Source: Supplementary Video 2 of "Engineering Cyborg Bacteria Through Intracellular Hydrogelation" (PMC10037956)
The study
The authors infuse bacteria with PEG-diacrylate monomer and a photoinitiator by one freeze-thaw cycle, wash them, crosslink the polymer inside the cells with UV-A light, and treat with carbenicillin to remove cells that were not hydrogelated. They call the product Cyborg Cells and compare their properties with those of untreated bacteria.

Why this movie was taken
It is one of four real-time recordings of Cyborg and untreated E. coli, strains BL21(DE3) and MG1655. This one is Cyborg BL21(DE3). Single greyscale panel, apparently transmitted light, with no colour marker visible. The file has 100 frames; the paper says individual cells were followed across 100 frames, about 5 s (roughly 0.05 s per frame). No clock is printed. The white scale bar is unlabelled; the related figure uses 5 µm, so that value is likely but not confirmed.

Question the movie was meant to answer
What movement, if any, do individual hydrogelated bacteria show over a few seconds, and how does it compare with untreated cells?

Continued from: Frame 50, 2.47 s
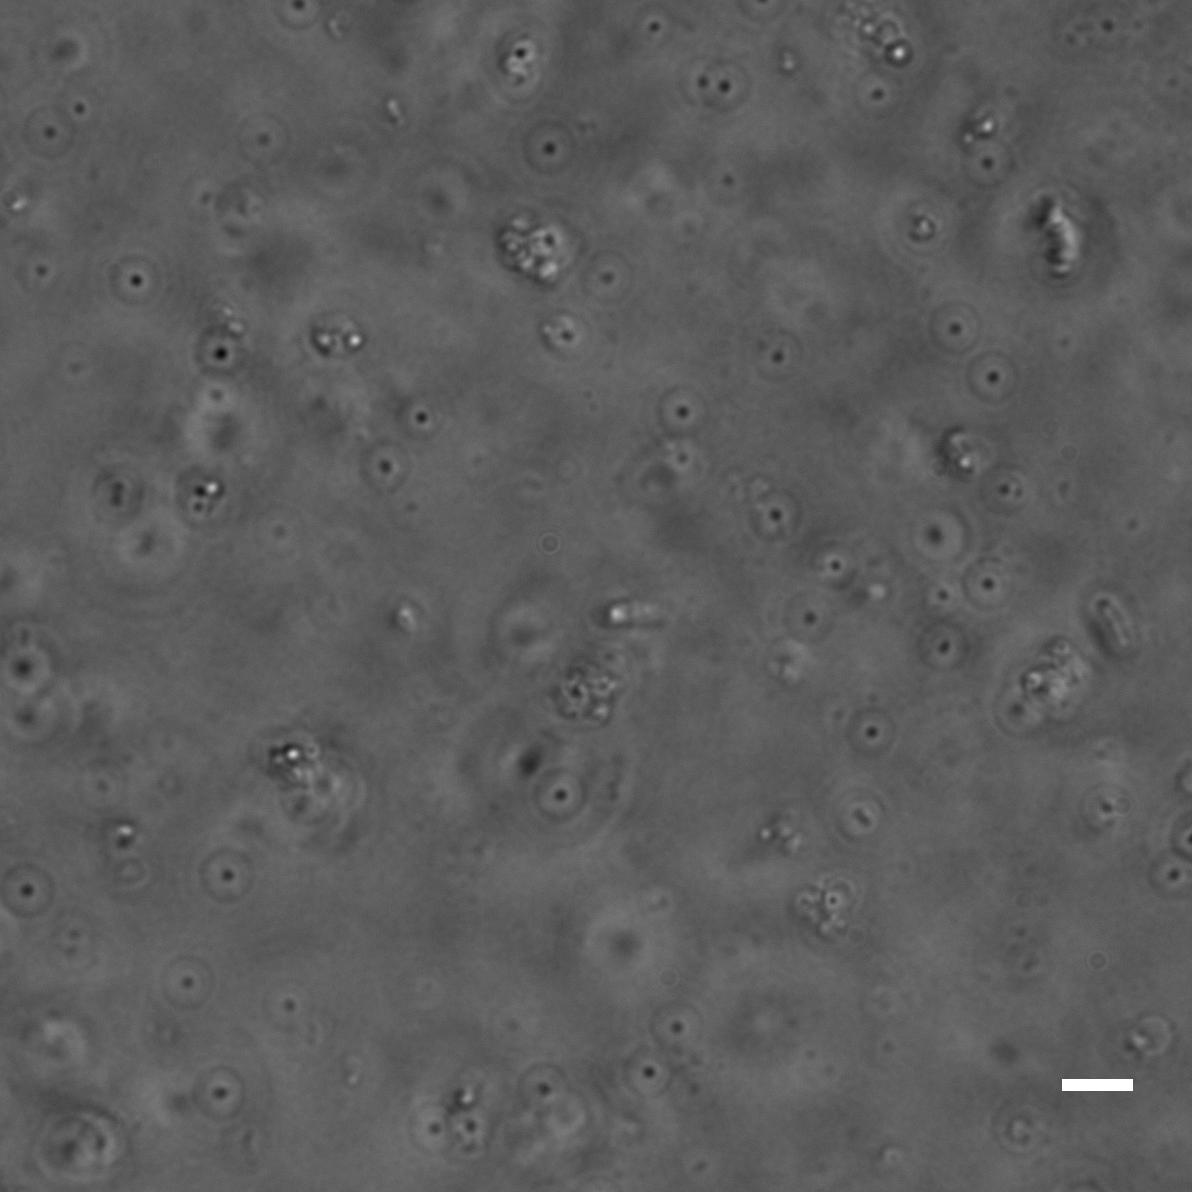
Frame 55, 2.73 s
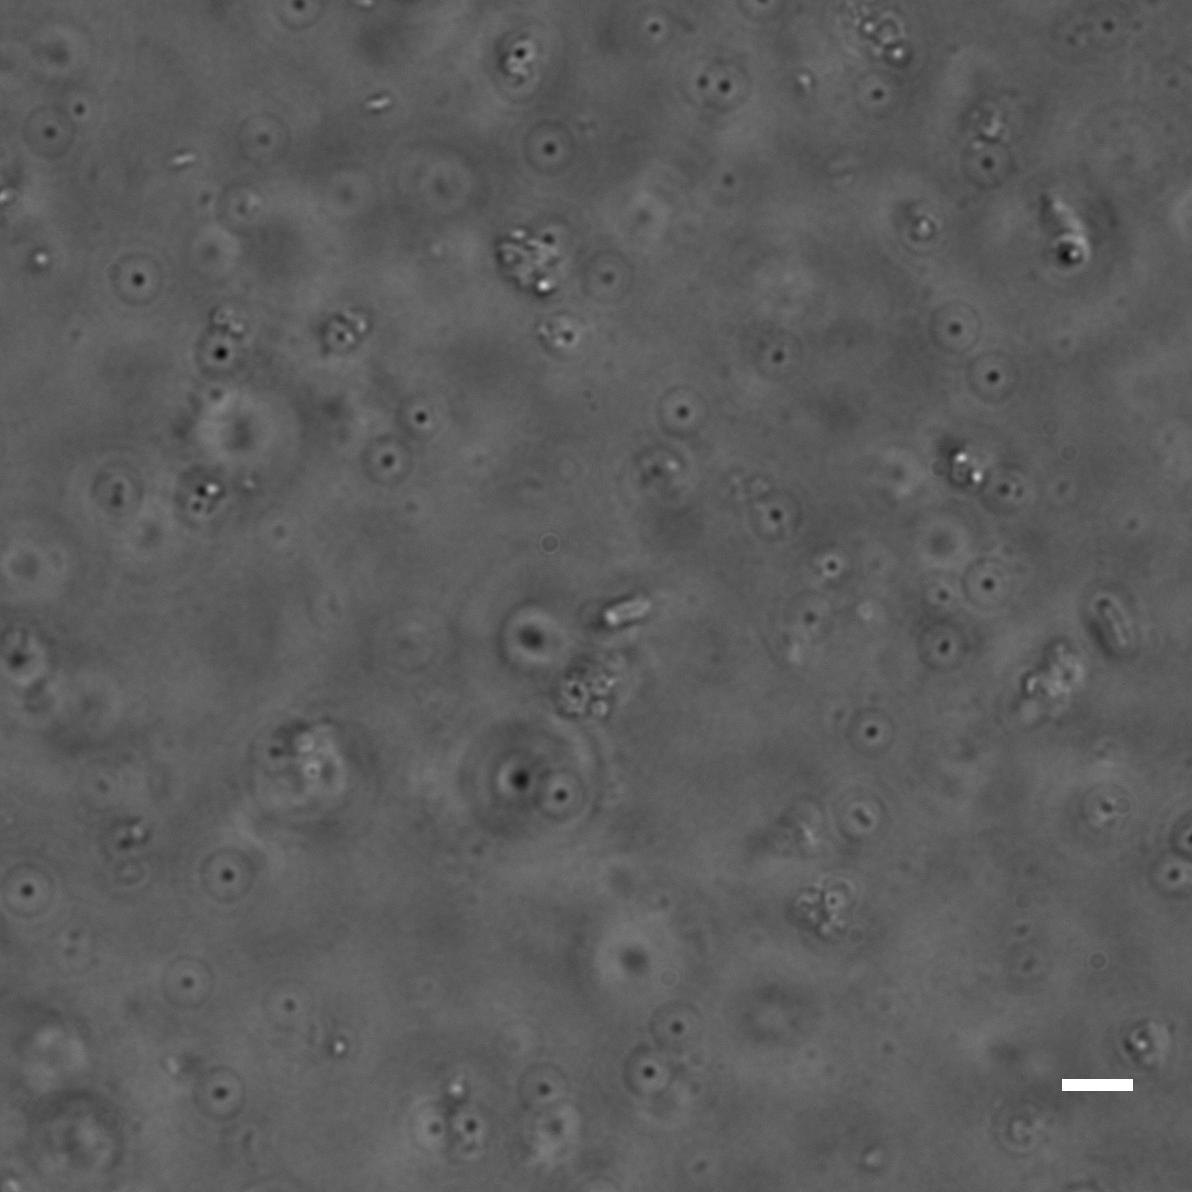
The free bacteria keep tumbling passively, and none makes a sustained run. The defocused bacterium beside the tilted rod reappears as an elongated dark body at 2.53 s, then shortens to a strong compact core by 2.68 s. Its loss of contrast just before was therefore temporary, and the uneven intervals still suggest irregular tumbling.

The tilted rod does not stay level. Its far end fades around 2.58-2.63 s, then returns as a short, sharp outline tilted the other way by 2.73 s, while its near pole moves less than about 1 µm. Reversible rocking fits buffeting better than a rotating motor; one interval with a quiet pole does not show that it is held.

The dark body by the stationary core approaches it by roughly 1 µm, then backs away as far, becoming more compact, so it probably tipped toward end-on. Two short bright rodlets come into focus at 2.73 s. The one I measured is about 0.5 µm thick and 1-2 µm long, much slimmer than the long rod, so small fragments are more likely than whole cells lying flat. That one was not evident just before, so it probably arrived or turned through depth.

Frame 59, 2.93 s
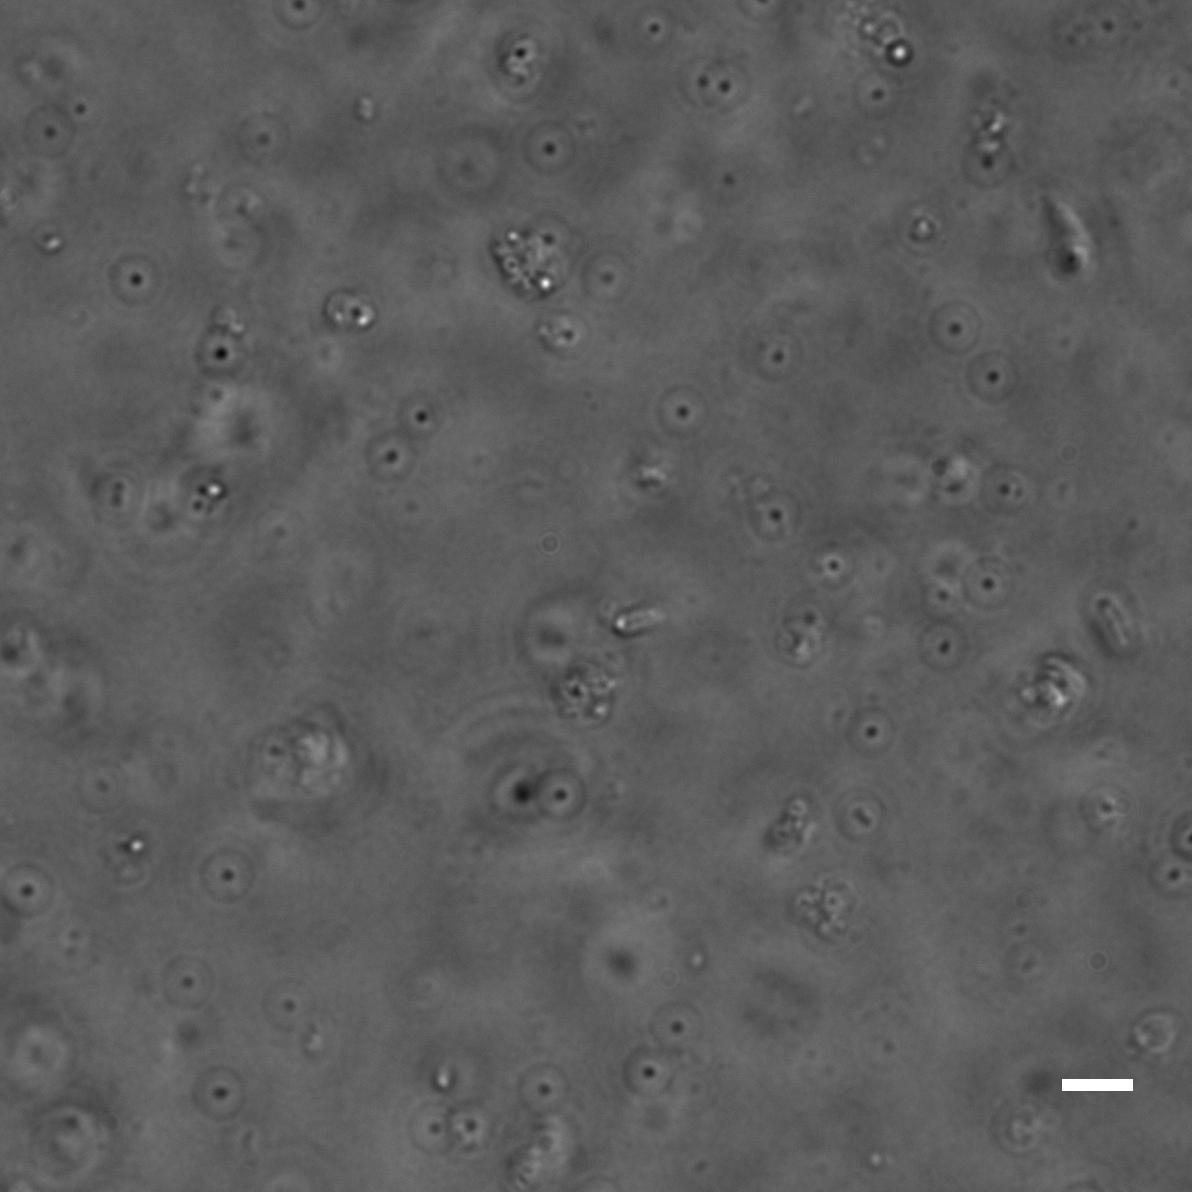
The free bacteria keep tumbling passively, and none swims. The two short bright rodlets shrink to small spots by 2.78 s and then blur within about 1-1.5 µm of where they started, so they probably tipped toward end-on while moving through depth. Turning that far in 0.05 s is fast even for small particles, so the timing or stirring doubt remains.

The tilted rod levels into a straight outline a little over 4 µm long by 2.83 s, holds it, then foreshortens again by 2.93 s as its far end fades. Its near pole shifts less than 1 µm but is now nearly 4 µm from its place at 0.96 s, so the rod is drifting as well as rocking. Its changing length is tilt, not growth, and its straightness is not evidence of the gel, because the wall alone keeps *E. coli* rod-shaped.

The dark body retreats from the stationary core by about 1 µm, then returns: another reversal rather than a run. The defocused bacterium beside the rod lengthens and fades, while two granular clusters sharpen, showing independent turning or movement through depth.

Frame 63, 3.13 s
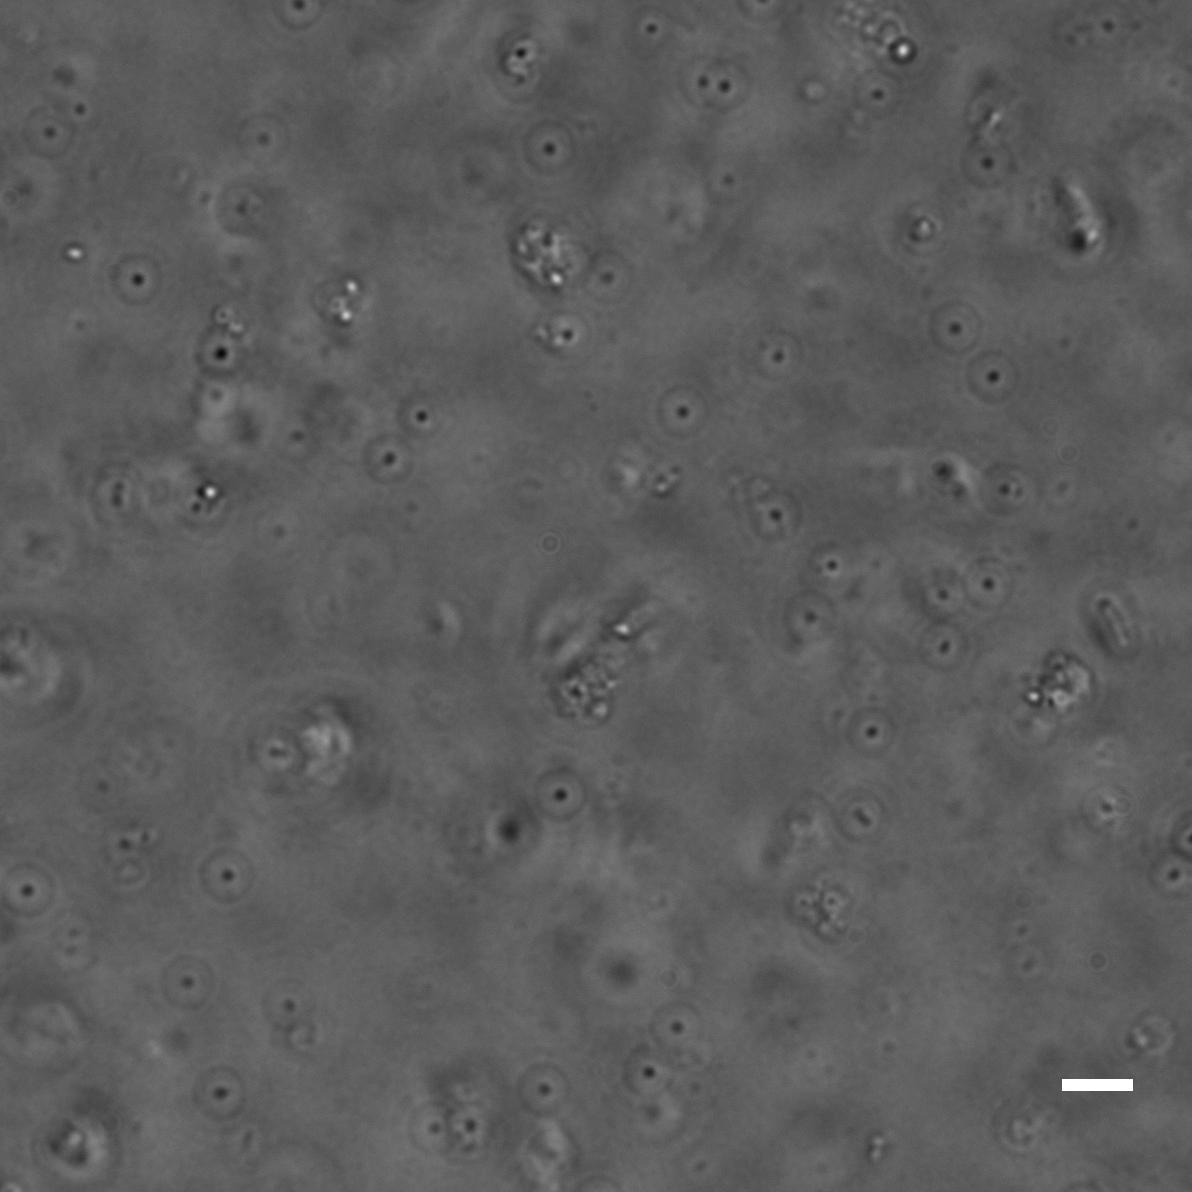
The free bacteria keep turning and wandering passively, and no cell makes a sustained run. The dark body beside the stationary core backs away with a displacement of about 2.7 µm, in unequal steps of roughly 0.5-1.0 µm that all point broadly the same way, with no full stall. This is its most directed stretch so far. Its own random steps of about 0.7 µm per frame would typically carry it 1.4 µm in this time, so the stretch is long but not extraordinary. Four steps are too few to separate propulsion from chance or local stirring.

The defocused bacterium beside the tilted rod regains a compact dark core by 2.98 s, keeps it through 3.08 s, then lengthens within about 0.05 s. Lingering near end-on before tipping over suits irregular tumbling better than steady motor rotation. The rod itself swings roughly 30° steeper by 3.08 s, then its far end fades, while its near pole shifts only about 0.5 µm in this interval.

A small cluster turns nearly upright, and a large granular clump shifts about 1 µm while neighbouring cores stay put, so aggregates still share the passive forcing.

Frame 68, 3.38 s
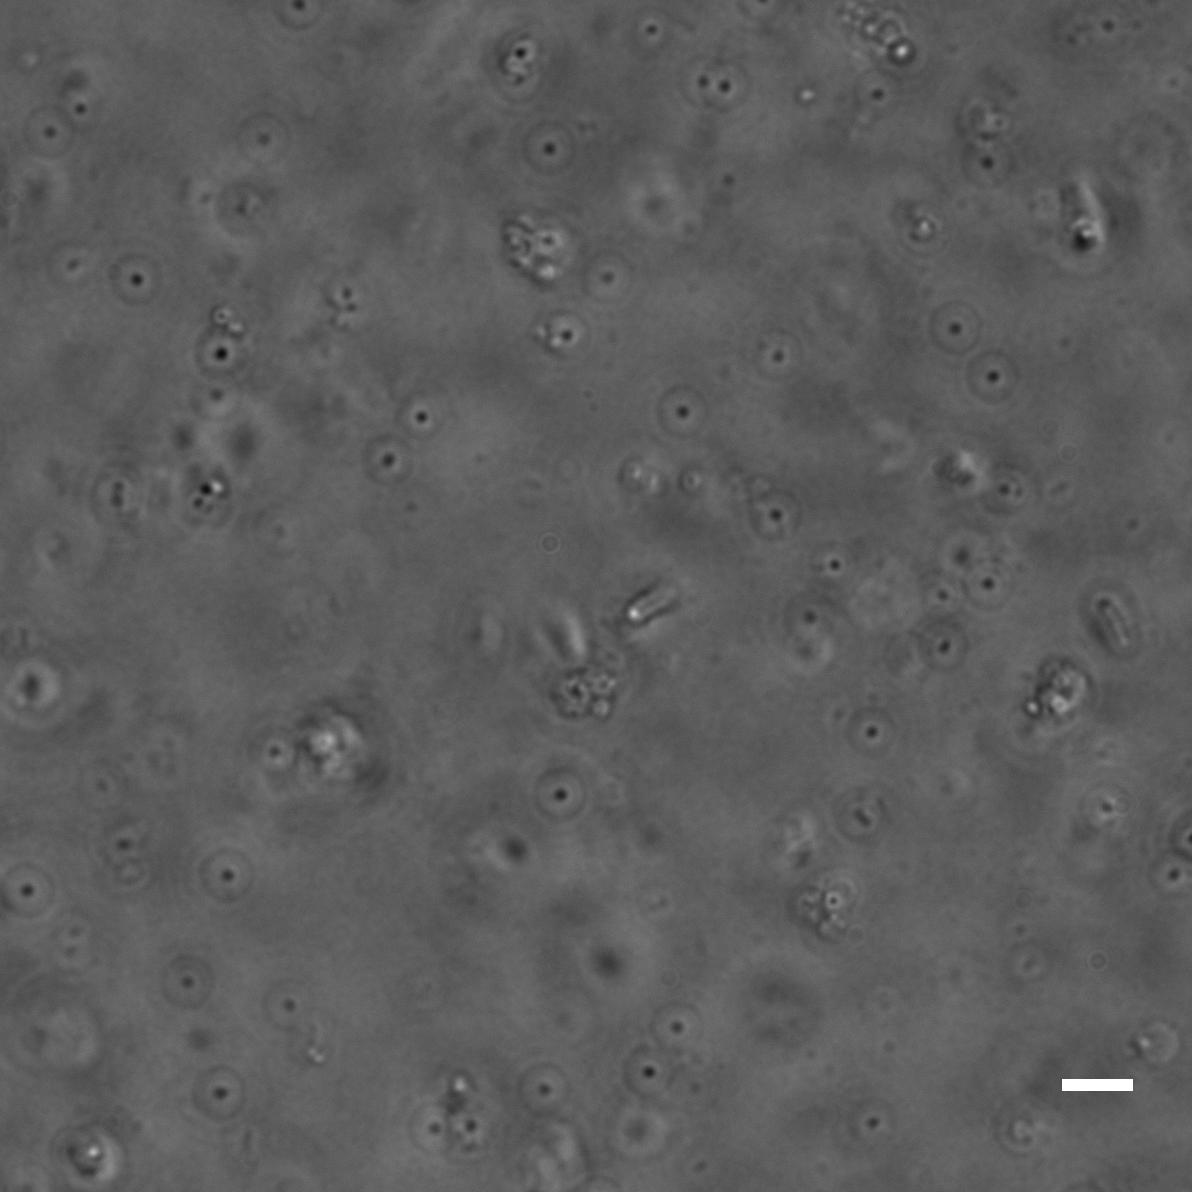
The free bacteria continue to rock, tumble and wander passively, and none swims. The tilted rod's far end returns by 3.23 s, blurs at 3.28 s and is sharp again by 3.38 s, giving a straight outline of roughly 4 µm. Its near pole has moved a little over 1 µm since 3.13 s, which adds to the evidence that the rod is free.

The defocused bacterium beside it turns from leaning one way, through a short, nearly upright view at 3.28 s, to leaning the other. One such turn does not establish continuous rotation, and its earlier irregular timing favours tumbling.

The dark body keeps retreating from the core, about 1.4 µm further and within roughly 30° of its previous heading, but at only half the pace, and it blurs. Since 2.93 s it has gone about 4 µm in 0.45 s, roughly twice what its own random steps predict. That is the nearest thing here to a run, yet it slows without any visible turn or obstacle, and a chance stretch picked from a long walk remains the simpler reading. The large granular clump also turns and shifts nearly 1 µm, while stationary cores and the flat rod hold still.

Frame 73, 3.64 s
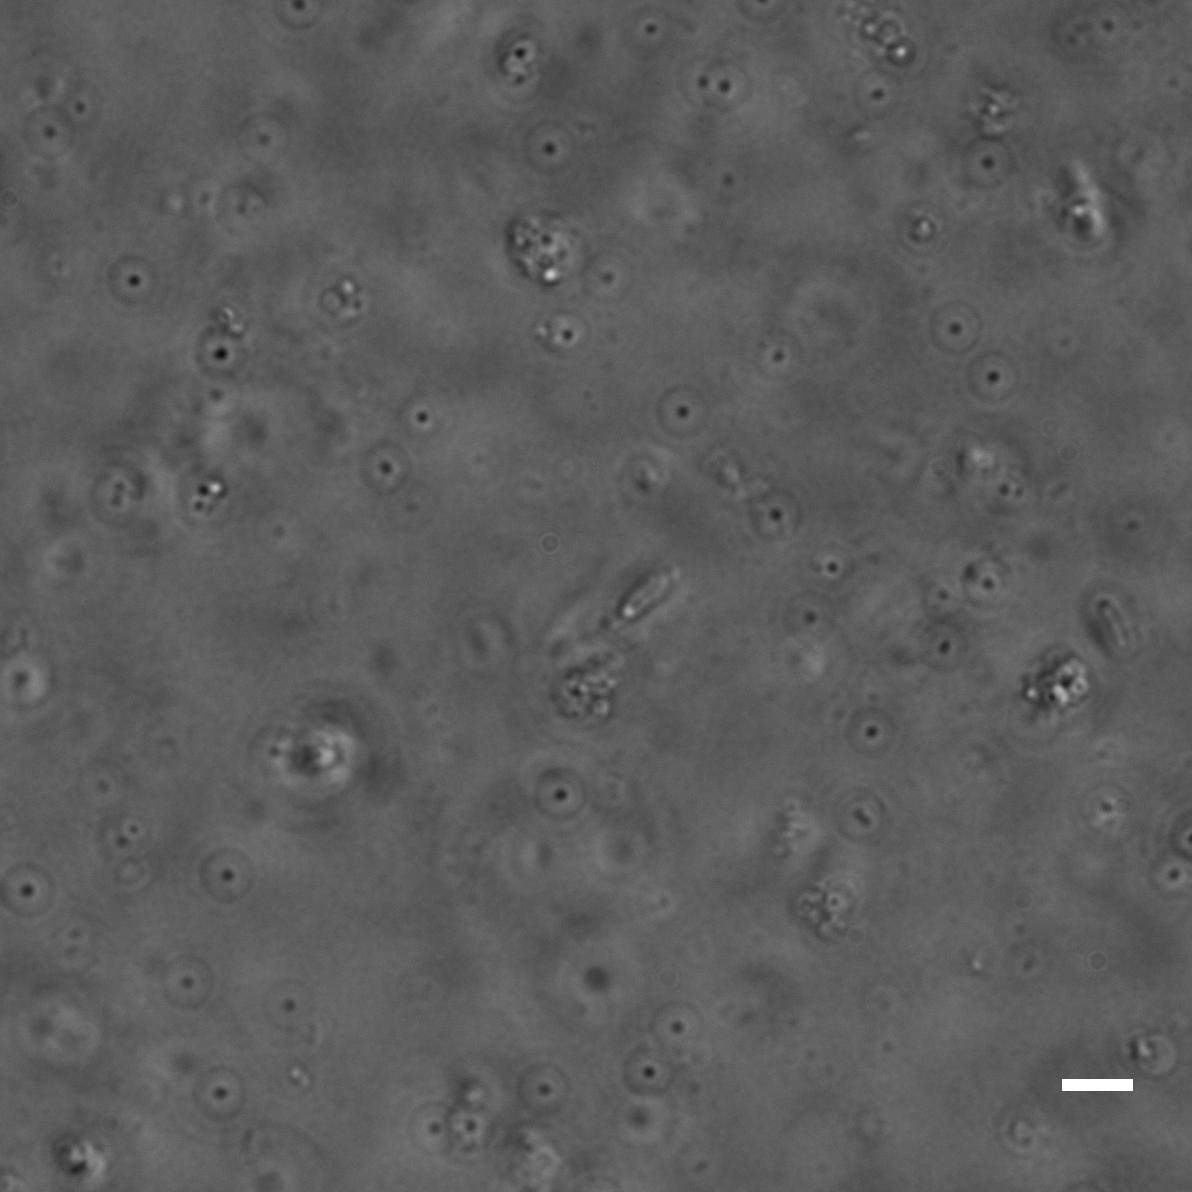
The free bacteria keep tumbling and rocking passively, and none swims. The dark body ends its long retreat: it turns back about 1 µm toward its stationary core by 3.43 s, then loses its dark centre by 3.54 s, probably by moving through depth or tipping. This reversal weakens the case that the retreat was propelled. I cannot follow the body reliably afterwards.

The defocused bacterium beside the tilted rod shortens to a dark, near-end-on core by 3.43 s. It then lengthens into a faint streak leaning the opposite way, roughly parallel to the rod, and keeps that orientation from 3.54 to 3.64 s. Flipping over and then lingering suits irregular tumbling better than steady motor rotation.

The rod levels slightly at 3.48 s, then swings about 20° steeper by 3.59 s. Its near pole stays within about 1 µm and the small particle shows beside it again, although that pole has moved about 4 µm since 0.96 s. The particle therefore travels with the rod, as attached debris would. The granular clump near the flat rod sharpens, probably by turning or changing depth, while most cores stay put.

